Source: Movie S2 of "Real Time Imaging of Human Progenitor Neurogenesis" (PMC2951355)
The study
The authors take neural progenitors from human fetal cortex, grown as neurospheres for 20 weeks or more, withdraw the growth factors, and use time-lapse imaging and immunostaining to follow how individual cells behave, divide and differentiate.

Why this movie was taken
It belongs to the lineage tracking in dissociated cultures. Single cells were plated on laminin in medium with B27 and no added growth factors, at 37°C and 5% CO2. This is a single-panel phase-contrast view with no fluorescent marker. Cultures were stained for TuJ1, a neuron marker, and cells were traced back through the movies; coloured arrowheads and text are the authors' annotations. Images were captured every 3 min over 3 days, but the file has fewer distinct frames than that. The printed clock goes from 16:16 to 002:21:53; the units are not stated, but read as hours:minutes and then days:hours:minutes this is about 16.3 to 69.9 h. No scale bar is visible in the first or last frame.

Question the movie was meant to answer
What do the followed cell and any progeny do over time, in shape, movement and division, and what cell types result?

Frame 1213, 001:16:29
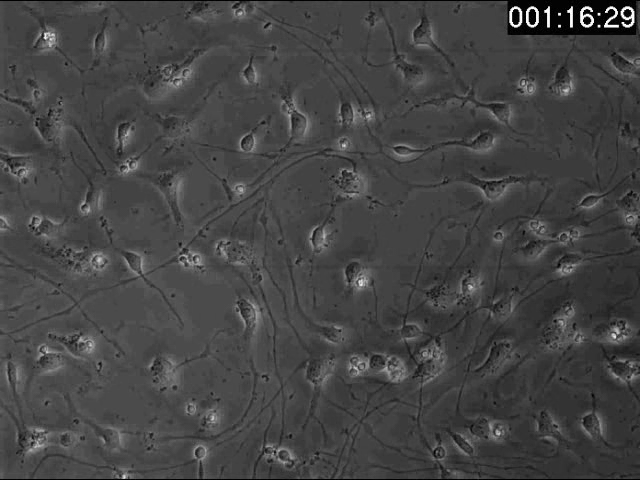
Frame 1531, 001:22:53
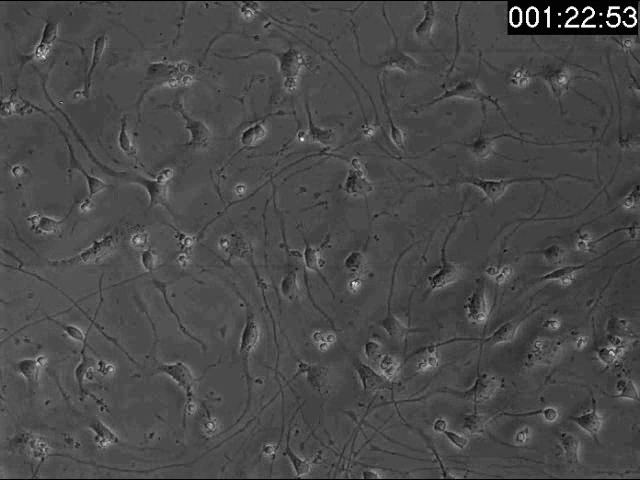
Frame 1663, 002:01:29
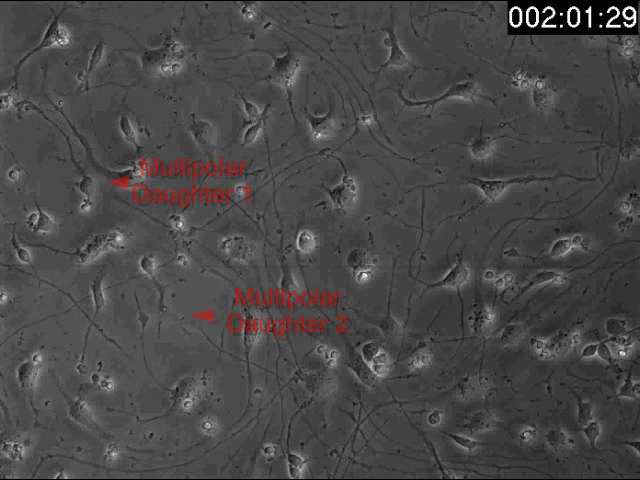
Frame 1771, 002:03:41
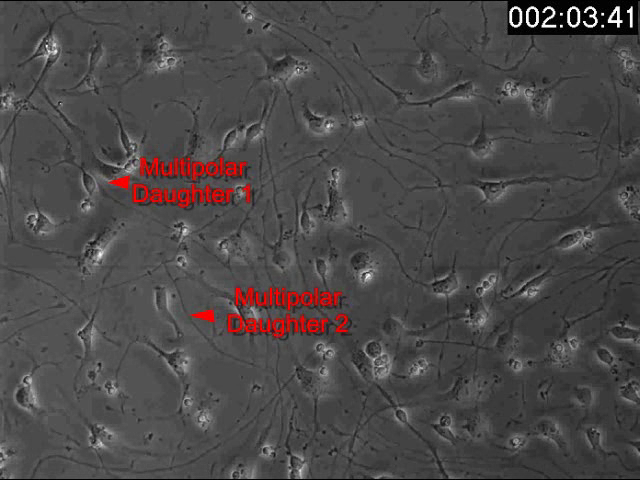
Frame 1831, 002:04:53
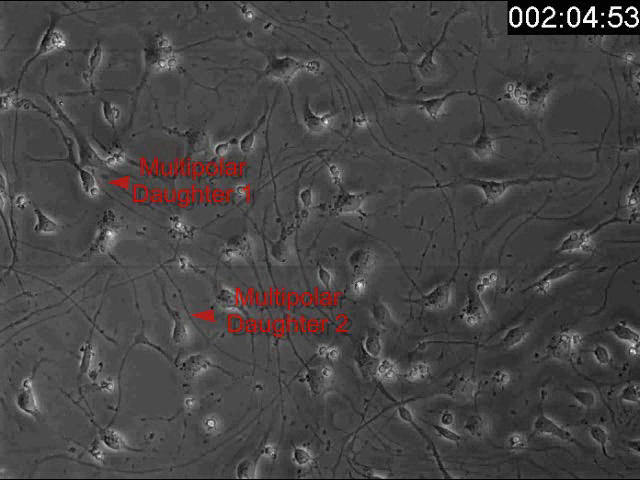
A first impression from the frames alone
Separated sister progenitors divide almost together after about 27-28 h. Seen: the mother cleaves at about 001:15:35, daughter 2 at about 002:18:41 and daughter 1 at about 002:19:29, a 48 min gap. For hours before this the sisters differed in shape, contacts and position. Inference: an inherited timer (for example levels of cell-cycle regulators passed on at the mother's mitosis) fits better than instruction by local contacts. Established: sister cell-cycle times are often correlated in other cell types. The closeness here, without added mitogens, is the notable part. A single pair cannot establish it, and daughter 1's track is less secure beside the 002:12:17 division.

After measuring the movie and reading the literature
Sister progenitors divide within an hour of each other
In the one sister pair that could be followed (1 of 1), two cells from a human neural progenitor moved apart and divided 27.1 and 27.9 hours after birth, 48 minutes apart; the authors had already reported this near synchrony, and its cause is untested.

First, what could not be tested: an inherited timer needs many sister pairs compared with unrelated cells born at the same time. This movie gives 1 pair and no matched unrelated cell, so cause is open.

The family itself is real. The mother radial-glia-like cell is first seen cleaved at frame 1166, daughter 2 at 2521 and daughter 1 at 2561. At 1.2 min per frame, the sisters' cycles last 27.1 and 27.9 h, a gap of 48 min with 6 min sampling. They were about 280 px apart by then, daughter 2 in open space and daughter 1 among fibres and debris.

The doubtful part was daughter 1. Two moments could have swapped it: when it slid around a large neighbour near frame 1840, and when that neighbour divided at about 2200. In close-up, the neighbour, on the right, rounds and cleaves while daughter 1 remains a separate dark cell on its left, and can be followed to its own cleavage. I accept the authors' label.

Is 48 min surprising? The evidence is mixed. With assumed independent cycles of 27.5 h mean and 3-4 h spread, a gap this small would arise in 11-15% of pairs, or 16-20% if both must divide in the movie; and this pair was chosen because both daughters divided and gave neurons. Against chance, only 3 of 63 non-family pairs among the 12 divisions I found were as close, and none of the 9 other divisions fell within 48 min of either daughter. Those cells do not share a birth time, were not traced to birth, and the screen is incomplete, so this does not settle the matter. Seven of the 12 divisions fell after 60 h, so field-wide timing also remains possible.

The paper's other movies cannot test it: 0 of 3 opened (S1, S5, S6) follow a second sister pair to division.

Most decisively, the source reports it. The text says that after more than 24 hours the two daughters 'divide symmetrically in near synchrony'; the Fig. 3 legend adds that they migrated apart first, and its panels show the same family and times. The authors offer no mechanism. Similar sibling synchrony, within a few hours, was later described for mouse spinal cord neural progenitors, and sister cycle correlation is widespread, with inherited regulators a common suggestion.

Verdict: correct observation, already in the source paper. Inherited influence is plausible from the literature, neither established nor excluded here. Only the exact cycle lengths are added.

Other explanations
1) Chance plus selection (about 30%). For: if sister cycles were independent with mean 27.5 h and SD 3-4 h (assumed values), a gap of 48 min or less would occur in 11-15% of pairs, or 16-20% once both must divide before the movie ends 30.3 h after birth; with SD 6-8 h, 6-12%. Against: only 3 of 63 non-family pairs in the field were that close (5%), though those cells do not share a birth time, so this is not the right null; literature correlations make full independence unlikely.
2) Field-wide timing, e.g. a late wave after plating and mitogen withdrawal (about 10% as main cause). For: 7 of 12 detected divisions fall after 60 h on the clock, 4 of them in the last 3.2 h (two are the sisters). Against: small counts and an incomplete screen; 0 of 9 other divisions fell within 48 min of either daughter.
3) Local contact or shared neighbourhood. Against: the sisters were 280 px apart with different neighbours. A shared diffusible signal is not excluded, and contact was not manipulated.
4) Mistracked daughter 1 (about 5%). Against: near-continuous track and the authors' own label.
5) Playback artefact. Rejected: continuous clock and no repeated kept frames.

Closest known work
Nearest: PMC2951355 (source, opened): the same pair and the same near synchrony. Left as new: only the exact times.
PMC6078350 (opened, passages), the nearest other paper: tracked mouse E15 spinal cord neural progenitors; 'Most sibling-cells divided synchronously within a time span of a few hours difference', and it cites similar synchrony in adult subependymal cells (Costa et al. 2011, not opened). Same: sibling synchrony in neural progenitors. Differs: mouse, with EGF or FGF2, many lineages.
PMC7018508 (opened, passages): many cell types have similar sister cycle lengths, possibly by inherited regulators; its own data are cancer and mouse ES cells.
PMC6299096 (opened, passages): sister intermitotic correlation 0.73 in 80 pairs of colon cancer cells; similarity of fates not explained by proximity.
PMC4779908 (opened, passages): review of adult neural stem cell live imaging; no statement about sister synchrony in the passages seen.
PMC9822260 (abstract only): inherited factors in interdivision-time patterns.

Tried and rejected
Identity swap of daughter 1 at 1831-1861 and at the 2196-2201 neighbour division (rejected). Ring-template detection of mitosis: gave 4597 hits and missed two known mitoses at the frames tested, so it was abandoned. A brightness-anomaly screen replaced it. Cells rounding at (150,55) and (275,450) late in the movie look like blebbing or debris and were not counted. The printed pair count in a check (2 of 21) covers 7 of the 9 others, because divisions at 1131 and 1366 were recognised only in that call's picture; the 3 of 63 was counted by hand from the listed frames. Not run: matched unrelated cells from birth to division (no such track obtained), sister pairs in contact versus apart (none available). Other movies as a repeat: no usable sister pair.

